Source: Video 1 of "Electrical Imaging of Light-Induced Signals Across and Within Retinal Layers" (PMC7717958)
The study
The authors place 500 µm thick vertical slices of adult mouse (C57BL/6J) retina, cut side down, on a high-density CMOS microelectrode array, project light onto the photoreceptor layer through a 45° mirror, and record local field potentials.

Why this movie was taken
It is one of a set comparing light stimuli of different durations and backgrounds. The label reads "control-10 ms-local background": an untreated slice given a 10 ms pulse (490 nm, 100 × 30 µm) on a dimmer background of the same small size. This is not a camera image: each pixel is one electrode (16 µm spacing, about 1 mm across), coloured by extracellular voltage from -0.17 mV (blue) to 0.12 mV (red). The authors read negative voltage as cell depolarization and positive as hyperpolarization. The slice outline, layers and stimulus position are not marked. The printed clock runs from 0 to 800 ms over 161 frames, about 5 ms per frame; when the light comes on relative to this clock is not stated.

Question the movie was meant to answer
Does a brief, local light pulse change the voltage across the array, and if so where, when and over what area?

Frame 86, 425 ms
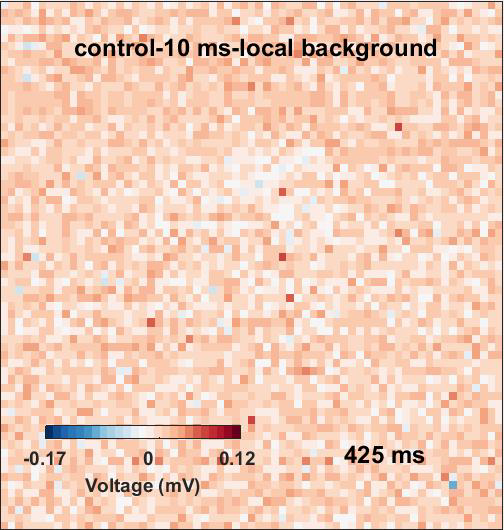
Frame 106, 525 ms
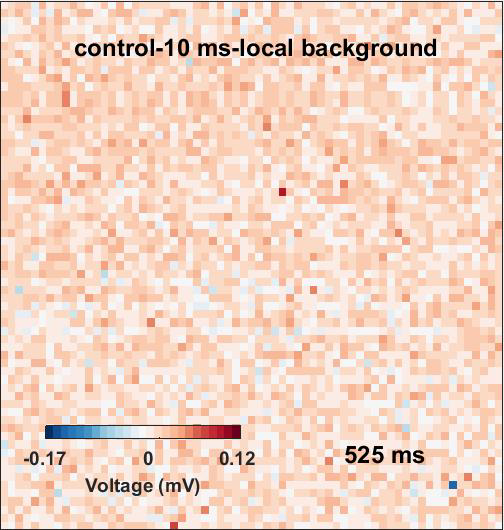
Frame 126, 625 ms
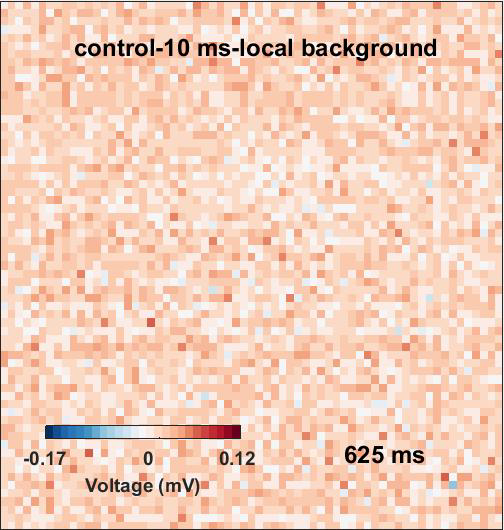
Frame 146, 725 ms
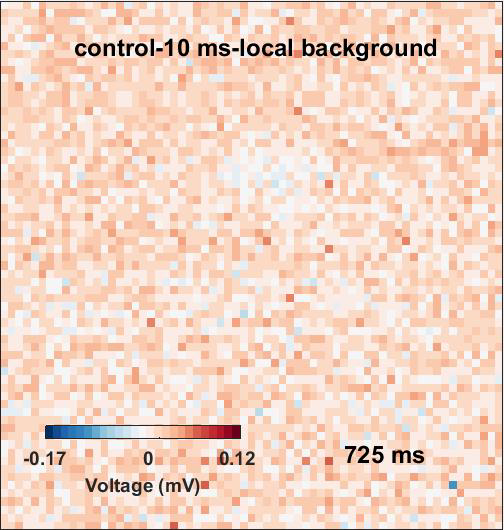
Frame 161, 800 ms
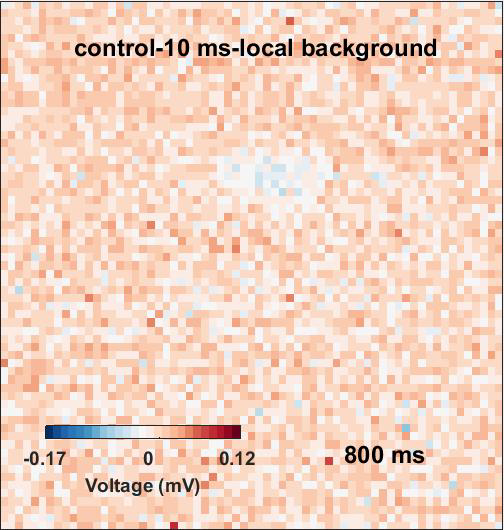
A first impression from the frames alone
A second, slow negative field re-forms in the same place after the first has disappeared. Frames show: the first patch cannot be told from nearby tissue by about 510-570 ms. A weak negativity then grows from about 590 ms, is visible as a patch by 640-660 ms, and is clear at 750-800 ms (about 0.028 mV below its surroundings in my notes). It is still present when the recording ends. Established knowledge: a monotonic recovery tail should not grow again, and the background does not mention a second phase after a 10 ms pulse. Inference: the same cells or glia are driven again by a slower process. Candidates are an OFF-bipolar rebound as glutamate release returns, amacrine feedback, a Müller potassium current, melanopsin-driven input, or the response to the steady local background or to a later stimulus event. Frame 1 shows no patch, so the late field does not simply continue across an 800 ms repeat, although subtraction of a pre-stimulus baseline could hide this.

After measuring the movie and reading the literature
Retina dips again long after a flash
In the one available movie of a 10 ms flash, the stimulated patch of a mouse retinal slice goes electrically negative, recovers by about half a second, then slowly goes weakly negative again in the same place; the paper's own Figure 3E plots a similar second dip at one electrode but does not discuss it, and its cause is untested.

A 10 ms spot of light on a mouse retinal slice produces a strong local negative field. Does a second, weaker field re-form there after the first has gone?

In the only 10 ms movie it does (1 of 1). Decoding colour into voltage, the stimulated patch reaches about -128 uV relative to nearby tissue at 100-125 ms, is level with it at 500-575 ms, then falls, with one small reversal, to -21 uV by 800 ms. None of 1,470 shifted masks changed by more than -6.8 uV, and about 65 of 68 electrodes went negative. The late patch has the same centre within half an electrode and the same depth; a lateral-layer reference gives the same answer. Its map is noisier and smaller than the first (regional correlation 0.36).

No other movie uses this pulse. Among the five 160 ms movies, related regrowth is clear in one (Video 2, flanks only), weak in one, marginal in one, equivocal in one and absent in one; the core regrows clearly in none of the three control ones. In Video 2 the flanks, where responses end sooner, regrow and the centre does not. This suggests that the late dip shows only where the first response has ended. That is inference from one movie, probably of the same slice.

The source paper plots the effect without describing it. In Figure 3E, one electrode under the spot, four of six durations recover and then dip again; the 10 ms trace reaches about -0.03 mV some 760-870 ms after light and partly recovers near 1 s. The passages read discuss peak, half-recovery and spread. Figures 5, 7 and 8 were not opened; no calls remained.

The figure weakens several doubts: the next pulse falls after the movie, the trace before light is not drifting down, and the wave turns up again. The first reader's frame 1 argument is weak, because the baseline window follows the previous pulse by only about 0.8 s.

The cause is untested. A delayed negative process, or a brief positive rebound cutting one long tail, gives the same curve. Bipolar, amacrine and Muller sources fit the depth. The drug traces are for 160 ms pulses and too compressed to help, and the spike raster shows no obvious common burst at 600-800 ms.

The observation is confirmed; 'the same cells or glia are driven again' is possible but unproven. Since the authors already plot the dip, its value is a modest lead: 20-40 ms pulses, longer sweeps, background-only trials and drugs would separate the accounts.

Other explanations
1. One slow negative tail with a transient positive rebound at about 450-550 ms cut into it. FOR: brief pulses converge towards a shared late level; it explains the same curves with no new event. AGAINST: no overshoot beyond +0.7 uV above reference, though a rebound need not overshoot. About 35%; untested and not excluded.
2. Baseline drift plus recovery. FOR: array-wide drifts of several uV exist; Figure 3E late levels do not all return to zero. AGAINST: the change survives local subtraction; a core-only drift of about -90 uV/s should show before light, but Figure 3E is flat or slightly rising there and its 10 ms trace turns back up. About 7%.
3. Next stimulus or light artefact. AGAINST: movie clock 0 matches light onset (inferred from response timing) and the next pulse is due near 1,010 ms, after the movie ends. About 3%.
4. Smoothing filter (Savitzky-Golay, window not stated). It could ripple near the steep onset; a ramp half a second later is not expected. About 5%.
Cell source (inference within 1 or the best explanation): bipolar, amacrine or Muller sinks fit the depth; no ganglion-layer preference argues mildly against melanopsin cells. The low-resolution raster of Figure 4A shows OFF-like firing about 100-300 ms after 10-20 ms pulses and no obvious common burst at 600-800 ms, which counts against a spiking ganglion-cell source.

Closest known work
Nearest, and the only paper opened: PMC7717958 (source). Same: preparation, stimulus class, location under the spot, and time course in Figure 3E. Left as new here: a map showing that the late field sits on the same patch and depth as the first (1 movie), and that in Video 2 regrowth is on the flanks and not the centre. The second dip itself is not new.
Search results only, not opened: PMC10351385 (origins of the ERG b-wave, review), PMC12817220 (ex vivo mouse ERG with blockers), PMC4758270 (LFP imaging in degenerated retina), PMC5312023 (On/Off single-photon processing). Their openings describe no second local negative field 0.6-0.8 s after a brief flash; the full texts are unchecked. Slow Muller potassium fields (slow PIII, M-wave) and delayed ganglion-cell OFF responses are leads from general knowledge; searches returned no direct test.

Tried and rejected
Noise: rejected, 0 of 1,470 shifted masks matched. Array-wide drift: rejected by subtraction against two references. Core-only drift: unlikely from Figure 3E, one electrode. Next pulse: outside the movie. A general late regrowth at the core: rejected, clear in 0 of 3 control 160 ms movies. Positive control: the same measurement finds the first response (-128 uV). Not run: background-only or drug tests (no data), Figure 7 (call limit). The first call failed on a missing module.

